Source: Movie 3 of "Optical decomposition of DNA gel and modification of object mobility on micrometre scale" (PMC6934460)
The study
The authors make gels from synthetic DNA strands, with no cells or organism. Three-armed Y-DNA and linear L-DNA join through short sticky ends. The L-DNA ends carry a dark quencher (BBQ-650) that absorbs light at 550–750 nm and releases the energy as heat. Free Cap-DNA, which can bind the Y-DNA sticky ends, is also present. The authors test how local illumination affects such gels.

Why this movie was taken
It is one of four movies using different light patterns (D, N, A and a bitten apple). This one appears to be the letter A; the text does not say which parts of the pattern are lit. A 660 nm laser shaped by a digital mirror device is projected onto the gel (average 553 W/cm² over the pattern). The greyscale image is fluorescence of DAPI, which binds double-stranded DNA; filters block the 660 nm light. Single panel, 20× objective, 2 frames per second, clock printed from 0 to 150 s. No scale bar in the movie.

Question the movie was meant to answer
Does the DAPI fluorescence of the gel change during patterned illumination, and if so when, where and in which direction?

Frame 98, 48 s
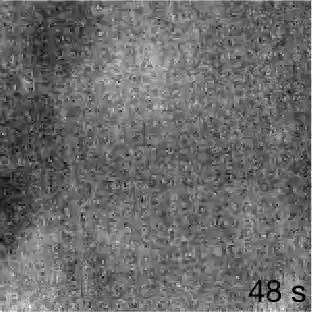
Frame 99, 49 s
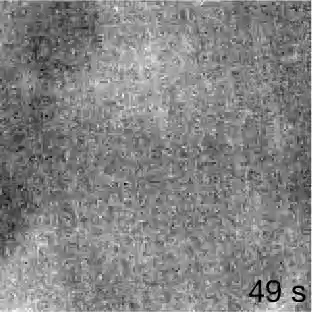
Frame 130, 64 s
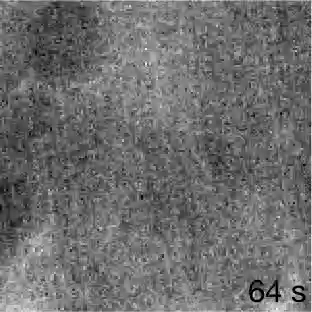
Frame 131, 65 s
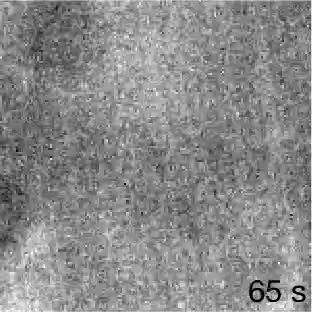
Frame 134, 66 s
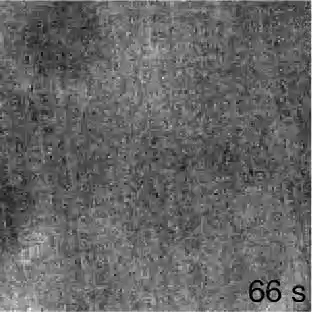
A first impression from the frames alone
Sparse gel beside the square fills in as the square empties. Frames: a dim zone reaches from the left side to the square's border until about 38–48 s. It then shrinks away from the square, and by 85–98 s a bright strip lies along that border, joined to the dense gel at the lower left. A brighter strip also appears to the right. The round dim area at the upper left stays, which suggests it is optical, whereas the lower dim zone was partly truly sparse gel. The filling begins roughly when the square starts to lose signal. Inference: freed DNA units may collect or relink in cool gel next to the melt, so the light would redistribute DNA as well as remove it. Gel compressed by outward pushing is an alternative.

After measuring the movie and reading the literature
Gel beside the light pattern brightens as it empties
As patterned light dims a square of DNA gel, a dim zone in the unlit gel to its left slowly brightens from the square outward, which fits loosened DNA (or its dye) spreading sideways but does not show that DNA moved or re-formed gel there.

First, what cannot be shown: one dye, per-image contrast stretching and no unlit control mean that movement of DNA and relinking of gel were not tested.

When red light warms a square of this gel, linkers carrying quenchers come off, DAPI signal first rises and then the square dims. Does unlit gel beside it gain? On the left in Movie 3 it does: a dim zone rises about 23 grey levels against gel below the square, 25-40 against three other references, and in 6 of 6 bins against 5 of 5 references. Noise suggests gain fell by a fifth; corrected, +13 to +19 remains. The upper-left circle is optical: it stays fixed. The right counterpart is weak: the two bins nearest the border fall and only outer bins gain. Gel above dims, and of 60 tiles around the square 26 rise and 17 fall, so this is not a general border gain.

The left rise begins as the square starts to decline and runs outward, half-rise at frame 87 beside it and about 170 at the field edge, in the same order with 5 of 5 references. The left rise recurs in 3 of 3 other pattern movies, but the outward order only in Movie 1. Fig. 5b,c, from another experiment, also shows a dark zone shrinking beside a lit square.

Slow outward spread of loosened DNA, or DAPI freed with it, into sparse gel is the best account (about 45%). The dense boundary does not advance, against simple squeezing. The paper's own unquenching, driven outside by leaked heat, is close behind (about 33%): the nearest gel brightens and then dims, as lit gel did. It predicts larger gains where DNA is denser; the correlation is negative in 4 of 4 movies but significant in only 2, and regression to the mean acts the same way. Gains outside sum to only 9-15% of the loss inside, so conservation is not shown. Excess Cap-DNA should oppose relinking (inference from the paper's design).

The source says DNA is 'dispersed by the thermal gradient' but never follows it outside. The nearest paper opened, PMC5830774 from the same group, saw light-made gel outgrow the spot, suggested diffusion, and saw doughnuts with dim centres. What is left as new is the one-sided, outward-ordered brightening of existing sparse gel, clear in Movie 3 and supported by Movie 1. It is real but modest, with cause open; separately labelled Y-DNA and L-DNA with raw images would decide.

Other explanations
1. Leaked heat or stray light unquenches DAPI outside, the paper's account of the early rise inside. FOR: nearest bins rise and then fall, later than the lit area (Movie 1 left 31-53-44; Movie 3 left -49, -29, -34), and cooler gel would react later, giving outward order. Fig. 6c shows about 1.2-fold gain from unquenching, with wide overlapping error bars. AGAINST: it should scale with local DNA, but change against initial brightness over ring tiles is negative in 4 of 4 movies, significant in 2 of 4 raw (Movies 3, 4) and 2 of 4 gain-corrected (Movies 3, 2). That test is weak: tiles are not independent, regression to the mean pushes the same way, and dark offset is unknown. About 33%.
2. Squeezing, bulk flow or focus change. FOR: lopsided response, no sample landmark to exclude focus; in Fig. 5b,c the dark zone's edge itself seems changed. AGAINST: the dense boundary in Movie 3 does not move in. About 14%.
3. Display stretch as whole cause. FOR: per-image scaling; corrected gain is smaller. AGAINST: survives 5 references; dense gel keeps its contrast. About 5%.
4. Dust or uneven excitation: fixed dust, ordered rise. About 3%.
New gel made by mild warmth, as in the 2018 paper, is counted in the relinking 15%.

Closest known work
PMC5830774 (opened): same group, same Y-DNA and L-DNA sequences, quencher on Cap-DNA instead. Light-made gel outgrew the light spot, 'may be due to the thermal or molecular diffusion', and strong, long light gave doughnut-shaped gel with a dim centre. Same: dim heated centre, brighter surround beyond the light. Different: gel made from solution, not pre-made gel being melted. Left as new: the one-sided, outward-ordered brightening of pre-existing sparse gel during melting. PMC6934460 (source, opened): dispersal and unquenching claimed, border not analysed. PMC7644619 and PMC10275875 (search openings only, not opened): general laser thermophoresis and DNA droplets. Ten searches at most were allowed and eight were made, so absence of closer print is not shown.

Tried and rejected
Dark pixel cluster at (124,183) as absolute zero: wanders 18-39. Streaks as pure gain standard: 0.55 inside, 0.71-0.73 outside, so partly signal or compression. Change-versus-brightness slope: -0.48, -0.33 after gain correction in Movie 3, weaker elsewhere, partly regression to the mean. Speck at (31,88): inconsistent shifts. Movie 4 right side: a simultaneous step. My earlier claim that Movie 2 supports the outward order is withdrawn: it depends on the reference.

